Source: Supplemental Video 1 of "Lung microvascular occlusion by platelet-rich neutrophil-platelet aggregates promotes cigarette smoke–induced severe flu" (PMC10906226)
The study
The authors expose male C57BL/6J mice to cigarette smoke or room air for 4 weeks, then give intranasal influenza A virus or sterile PBS (vehicle), and use two-photon intravital microscopy of the intact lung in live, anaesthetised, ventilated mice to study neutrophils, platelets and blood flow.

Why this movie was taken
By its number and the text, it shows a room air plus vehicle mouse (no smoke, no virus) at day 2 after inoculation; the frames carry only a clock. Single panel, one field of view. Purple (pseudocolour): FITC-dextran in the blood, marking the microcirculation. Red: neutrophils (anti-Ly6G). Green (pseudocolour): platelets (anti-CD49b). Erythrocytes are unlabelled and appear as dark cells within the purple vessels; alveolar air spaces without dye appear black. The printed clock runs from 0.0 to 2.0 min over 225 frames (about 0.5 s apart). The matching figure gives a 50 µm scale bar; that the bar in the movie is the same is assumed.

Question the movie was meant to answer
How do blood cells behave in the lung microcirculation under this condition, and what is the state of blood flow?

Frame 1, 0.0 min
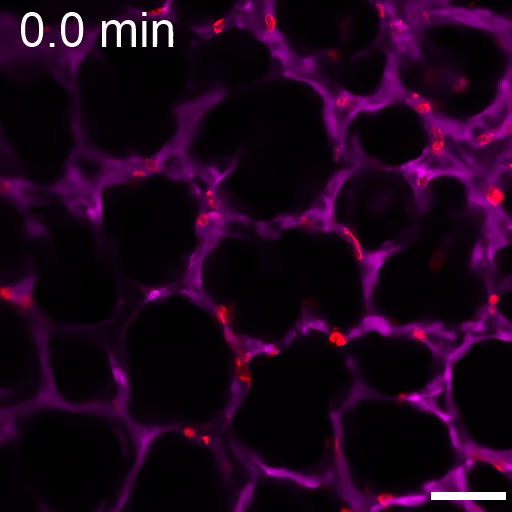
The lung is exchanging gas across thin alveolar walls, where capillaries form a dense mesh around each air space. FITC-dextran fills the plasma in this mesh and outlines dye-free alveoli roughly 40-95 µm across, if the bar is 50 µm. The right ventricle drives blood through many parallel segments, so a cell held in one can be bypassed through its neighbours. Mouse lung capillaries are often under 5 µm wide, narrower than a neutrophil [PMC12126238], so neutrophils must deform and pause while erythrocytes and platelets pass; this gives even healthy lungs a "marginated" neutrophil pool.

This room air, vehicle-treated mouse sets the baseline against which smoke and virus can be judged: do neutrophils pass or stay, do platelets join them, and does plasma reach every segment?

At the start the network looks well perfused, with dextran continuous along most septa and no obvious large dye-excluding plug. About 40 Ly6G-labelled neutrophils are scattered mostly singly or in small groups along the walls. Some are round, while one is drawn out to about 20 µm along a thin septum, probably squeezed into a capillary. Faint neutrophil signal over some air spaces probably comes from septa outside the focal plane rather than from emigrated cells. No CD49b platelet signal of any kind is visible, so there are no detected aggregates but also no single platelets to follow. Filled vessels alone do not prove flow; cell movement must show that.

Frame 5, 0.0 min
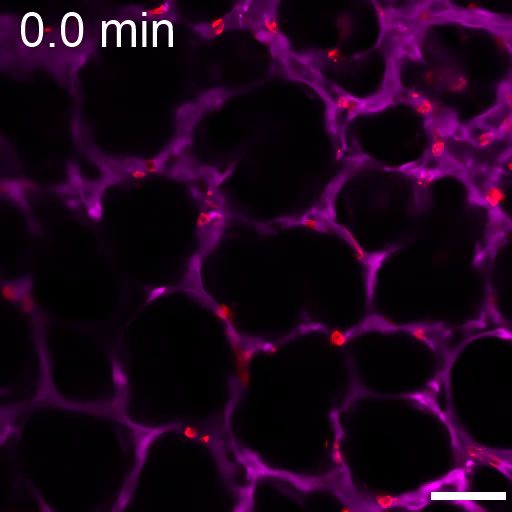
Blood is moving through this bed while a subset of neutrophils stays put, so the healthy lung already shows two neutrophil behaviours within about two seconds. Most labelled neutrophils hold their places, including the round cell at an alveolar corner and the stretched one in its thin septum, which probably remains wedged against the capillary wall. Just beyond that stretched cell, another neutrophil appears at the septal junction and is gone about half a second later. Its brief presence fits a free-flowing cell carried through a wider or parallel segment, although a single sighting gives no direction and it could have slipped out of focus.

Dextran still fills the septa around the held cells, and the dark gaps within it rearrange, as expected if erythrocytes are passing. Small changes in neutrophil outline and brightness cannot be read as crawling, because breathing and heartbeat shift the focal plane. No platelet aggregate is evident.

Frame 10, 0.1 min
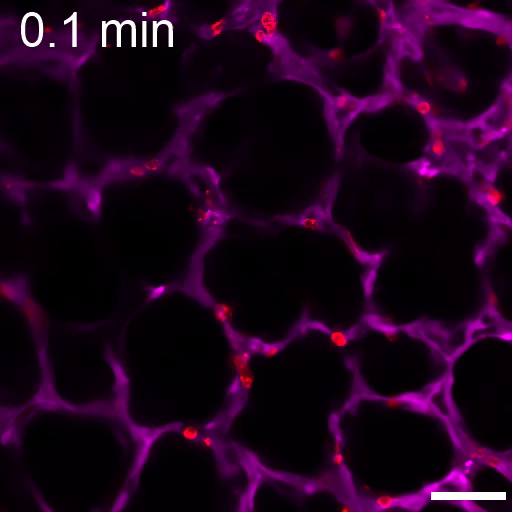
Most neutrophils stay held while at least one probably shifts between holding points, so the held pool appears to exchange with the circulating one. On the upper wall of the small alveolus just beyond the round corner cell, a neutrophil that had been steady from the start is gone at the end of the interval, while a fainter one lies nearly 20 µm along the same wall. This could be one cell released and caught again, or two different cells. In the lower septum of that alveolus, a neutrophil that was only faintly visible from the start sharpens and stays near its spot for roughly two seconds. It was probably already lodged in a narrow segment and came into focus, rather than being newly caught. Elsewhere, a neutrophil shows in a septum only briefly, consistent with rapid transit.

The round corner cell and the stretched cell remain in place. Dextran still fills the septa around them, so retention has not visibly cut off plasma. The smear along one septum now resolves into adjacent neutrophils, probably through a focus shift rather than recruitment. No platelet signal is evident.

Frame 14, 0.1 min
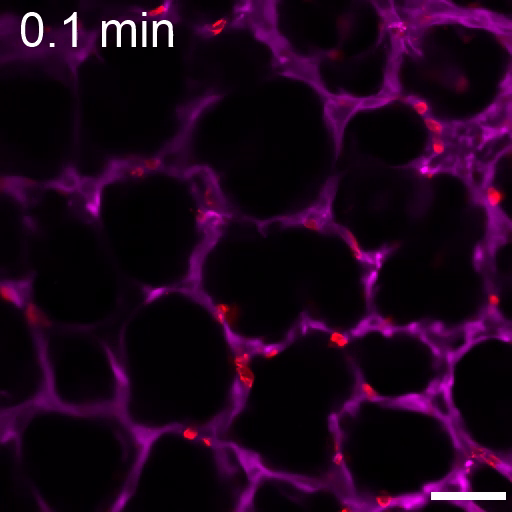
The lodged neutrophil in the small alveolus's lower septum now appears to come free, supporting the idea that held and circulating pools exchange. It stays put for about another 1.5 seconds, then its site is empty and a neutrophil lies roughly 17 µm along the same wall, at the septal junction. This is probably one cell hopping to the next narrow point, although a second cell arriving as the first left would look the same. While it was held, the adjacent segment was bright with dextran, and it dims by about a fifth as the cell goes. Fewer erythrocytes entering past the held cell could explain that, but a small change in depth could too.

Elsewhere, a clustered pair reduces to one cell and then disappears while a nearby neutrophil remains, fitting release, though defocus is possible. By the small alveolus with two resident neutrophils, a third settles between them for the last two frames, while another appears nearby in a single frame. The round and stretched cells remain held, and no platelet signal is visible.

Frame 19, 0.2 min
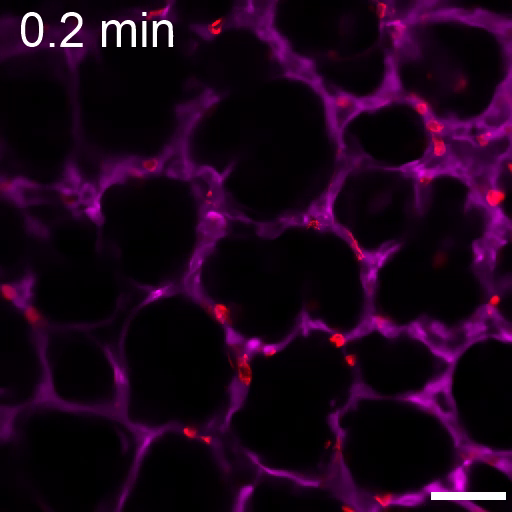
The small alveolus below the round corner cell loses one neutrophil and gains another, so capture and release continue side by side. The neutrophil at its septal junction is gone within about half a second. Almost at once, a blurred neutrophil signal appears beside the round cell, and half a second later a compact neutrophil sits just below it in the thin left septum, where it stays for the remaining 1.5 seconds or so. This is probably a new arrival from the corner side that wedged in a narrow segment, although the junction cell moving about 24 µm along the same wall cannot be ruled out.

The third neutrophil that joined the resident pair stays throughout, making it a true, if brief, retention rather than a passing cell. The round and stretched cells also hold. Dextran still reaches the septa around all of them and its mottling keeps changing, consistent with erythrocytes flowing through neighbouring segments. Neutrophils that brighten on other septa may only be entering focus. No platelet aggregate is visible.

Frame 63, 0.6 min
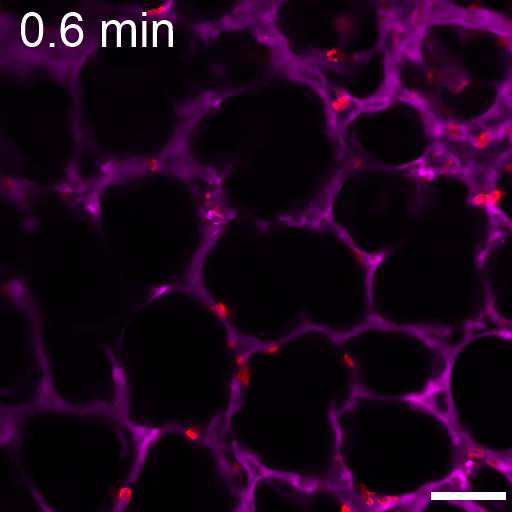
Neutrophils keep turning over in this healthy bed, over tens of seconds as well as within single seconds. The resident pair on the small alveolus's right wall and the third cell that joined them are gone by 0.4 min and stay absent, so "resident" meant a long pause. Beside a neighbouring larger alveolus, a single round neutrophil becomes an elongated, roughly two-cell group that persists to the end. A second cell was probably caught behind or beside the first, though spreading of one cell could contribute.

The round corner cell holds until about 0.5 min, then disappears within about half a second. The neutrophil just below it, lodged since 0.1 min, dims at the same moment but is already recovering at the end while the corner stays empty, so release is more likely than a change in depth.

The stretched neutrophil changes shape. It lies about 20 µm along its septum until about 0.4 min; by 0.5 min most of it has gathered into a body about 10-12 µm long at the junction end, still trailing a thin streak. It is probably working its way through a narrow capillary rather than sitting inert.

Dextran still fills the septa, including those the trio vacated, and no platelet signal is visible. Local neutrophil grouping therefore has not visibly blocked plasma.

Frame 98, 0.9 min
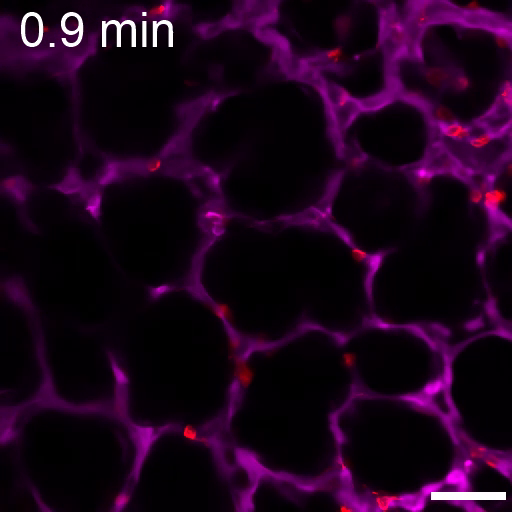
Neutrophils leave some capillary segments while others keep holding them, so turnover continues without visible stasis. The neutrophil at the corner between a large alveolus and a small one stays until about 0.7 min, then vanishes within roughly a second. A streak of neutrophil signal appears briefly on the adjoining wall, fitting a cell squeezing away, although a second cell passing there is possible. Only a faint spot later marks the corner. Another neutrophil disappears from a septum between two central alveoli by about 0.75 min and stays absent, probably also released.

By contrast, the neutrophil that had been stretched along its thin septum stays at the junction end throughout, now a compact ring about 10-12 µm long. Its trailing streak shortens and is lost by about 0.8 min, as if the rear had been drawn in. It fades for a few seconds at a time and returns at the same spot, as expected from a shift in depth. A tight neutrophil group in a thicker wall also persists, and a cell lies beside it at the end.

Dextran remains continuous through vacated and occupied septa, and no platelet signal is visible, so these pauses resemble marginated neutrophils in transit rather than an obstructing plug.

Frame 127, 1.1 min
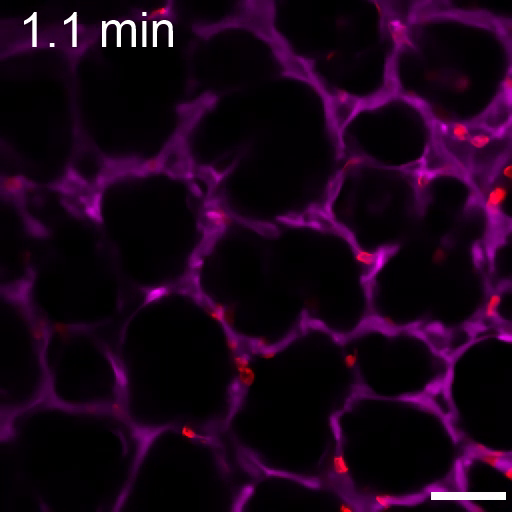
Neutrophils continue to lodge, leave and pass in transit within the same perfused bed. A neutrophil lodges in the left wall of a small lower alveolus, where only a faint trace lay before. It appears as a compact cell near the start of the interval and holds its place for about 10 seconds, so this is a sustained pause rather than a passing cell. Conversely, the dimmer neighbour of a bright neutrophil in a thick septum holds until about 1.0 min, then disappears and stays absent while the bright cell remains, probably a release. At a central septal junction, a third neutrophil shows as broken signal, then as a compact elongated cell, and is gone about a second later, fitting a brief stop in transit.

Other pauses are longer: the neutrophil in the thin septum beside this junction and the pair near the small upper alveolus stay throughout. Dextran still fills the surrounding septa and no platelet aggregate is visible, so neutrophil retention still shows no sign of obstructing flow.

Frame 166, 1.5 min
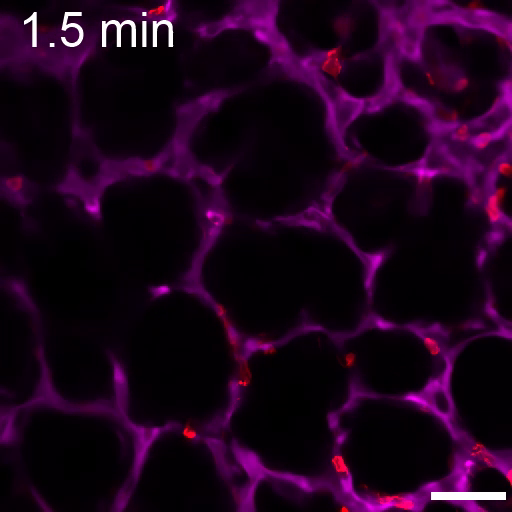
A long-held neutrophil is released, and new ones arrive, so turnover continues. The compact neutrophil at the central junction, the one that began as the stretched cell, creeps the last few micrometres along its septum, turns into the junction at about 1.2 min, and fades over the next three seconds or so until it is gone by 1.3 min. It stays absent while dextran fills the junction, so it probably slipped free after more than a minute in one capillary.

Nearby, a neutrophil arrives abruptly in the septum above a small alveolus at about 1.3 min. It fades and sharpens again once in place, then fades near the end together with its septum, so it is probably still held slightly out of focus. A separate neutrophil then streaks along the lower wall of the same septal triangle while the first is still visible, and lodges in that alveolus's right wall; this is a second cell, not a hop. Elsewhere, in a branch of the thick septum holding the neutrophil group, a second neutrophil bunches against a held one and the pair clears to one within about a second, consistent with transit.

Other neutrophils, including those in the left walls of two lower alveoli, remain held. Dextran stays continuous and no platelet signal is visible, so pauses of very different lengths still coexist with open plasma paths.

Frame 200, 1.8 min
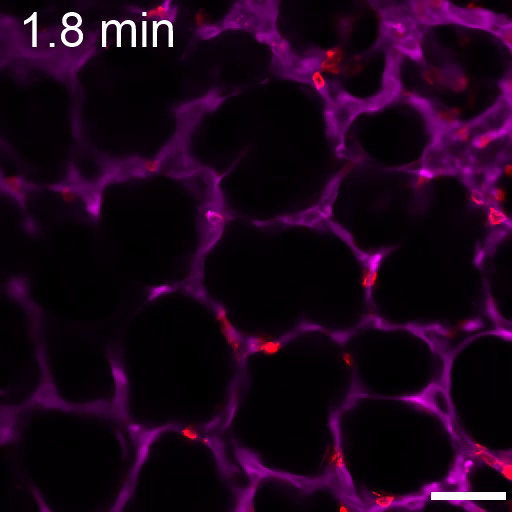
Capture and release continue together, and a neutrophil is newly held in a septum where none sat before. It lodges abruptly in the thin wall between two central-right alveoli at about 1.5 min, just below the junction through which the long-held cell left, and stays there for about 14 seconds, lengthening from roughly 10 to 15 µm along the wall. It is probably wedged in a narrow capillary, or briefly adhering to its endothelium. Dextran remains visible on both sides of it, so this single cell has not visibly emptied the segment of plasma.

Meanwhile, the neutrophil at the upper right of the small alveolus below pauses for only about two seconds before it is gone at 1.5 min, probably released. The last of the neutrophil group in the left wall of the neighbouring larger alveolus leaves just after 1.7 min. Tissue motion blurs the region once; the cell then reappears farther up, moves about 11 µm in all to the septal junction, and is gone within about two seconds, while the neutrophil already held in the adjoining septum lengthens. The leaving cell probably lodged again beside it, though release into flow is possible. Near the upper small alveolus, a compact neutrophil settles beside the existing group; it may be a new arrival or a group member that shifted.

No platelet signal is visible, and neutrophils still exchange within an open network.

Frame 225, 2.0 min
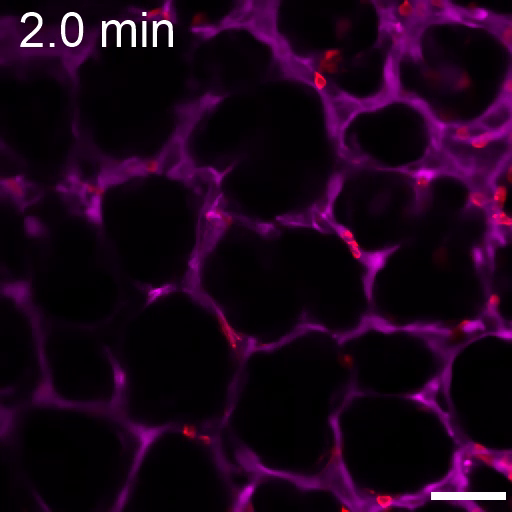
One capillary segment releases its neutrophil while a neighbouring segment catches another. The cell lodged between the two central-right alveoli since about 1.5 min creeps roughly 7 µm up to the junction, narrows into a thin streak along its septum at 1.9 min, and is gone about a second later. It probably deformed enough to slip free, leaving a dextran-filled segment after a hold of about 22 seconds.

A second neutrophil is already lodged in the adjoining septum, just across the junction, while the first is still visible, so this is a separate cell rather than a hop. It arrives within about half a second in the very septum that held the stretched cell at the start, lies about 20 µm long, and edges about 6 µm toward the junction over the remaining 7 seconds, probably squeezed into the same narrow capillary. A ring-shaped neutrophil seen once at a septal junction below fits rapid transit. Just below it, the neutrophil caught at 0.1 min is still in place.

To the end, dextran remains continuous and no platelet signal is visible. This room air, vehicle baseline is therefore one of neutrophil holds lasting from under a second to more than 1.8 minutes in a perfused bed, although flow speed was not measured here.

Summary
This room air, vehicle-treated lung holds some neutrophils in its capillary mesh while blood keeps moving past them. Neutrophils probably pause where segments are narrower than the cell, and parallel segments let plasma and erythrocytes bypass them. Dextran keeps filling the septa throughout, and its shifting dark gaps fit passing erythrocytes. Holding times span a wide range. Some neutrophils appear for about a frame (0.0-0.1 min), as expected in rapid transit; others pause for seconds; the round corner cell leaves at about 0.5 min; and a neutrophil caught at 0.1 min just below it is still there at 2.0 min. Of about 39 sites held in the first 9 seconds, roughly half are empty at some later time, while eight stay clearly occupied throughout, though not necessarily by the same cell. In dogs, single transits of 2 s to 20 min have been seen [PMC8089477].

The septa fade and return every 9 s or so across the whole field, probably ventilation beating against the frame rate. Short disappearances may therefore be cells crossing the focal plane. Abrupt arrivals and losses that last through several cycles remain convincing.

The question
Neutrophils in this lung are retained mostly singly or in small groups, within a perfused network, and many later leave. Dextran continuity (0.0, 0.6, 1.5 and 2.0 min) and rearranging erythrocyte gaps show plasma reaching the septa, with no obvious large plug. The stretched cell's departure at about 1.25 min and the group's clearance at about 1.75 min show that even long-held cells can leave. No platelet signal of any kind rises above background in this movie, although platelets show clearly in another movie of the same study, so no aggregate formed that the label could detect, and platelet behaviour is untested.

The movie answers the question partly: clearly for patency and neutrophil retention, not for platelet behaviour, and not for flow speed. One field in one mouse cannot show how smoke or virus changes this state.

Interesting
1. One thin septum holds two different neutrophils in turn. The first lies stretched over 20 µm at 0.0 min, gathers into a compact body at the junction end by 0.5 min, creeps into the junction and leaves at about 1.25 min. The septum is then empty for over a minute's half, more than three focus cycles, until a second neutrophil arrives within half a second at 1.9 min and lies along it at the same length. That segment is probably a preferred, narrow holding site. Confidence is moderate. Longer ventilation-gated z-stacks, with capillary width measured, would decide.

2. Held neutrophils move slowly before they go: the stretched cell shortens and advances, the cell just below its junction shifts about 7 µm before release, and the last cell of the thick-septum group moves about 11 µm to a junction at 1.75 min and probably lodges again beside a neighbour. This could be intravascular crawling or passive squeezing under blood pressure. Confidence is moderate for the movement, low for its cause. Blocking Mac-1 or LFA-1, with gated tracking, would test adhesion against mechanical trapping.

3. Some septal corners stay dextran-bright (0.0-2.0 min). They may be corner vessels carrying few erythrocytes, or cells that took up dextran. Confidence is low. Labelled erythrocytes and a phagocyte marker would separate these.

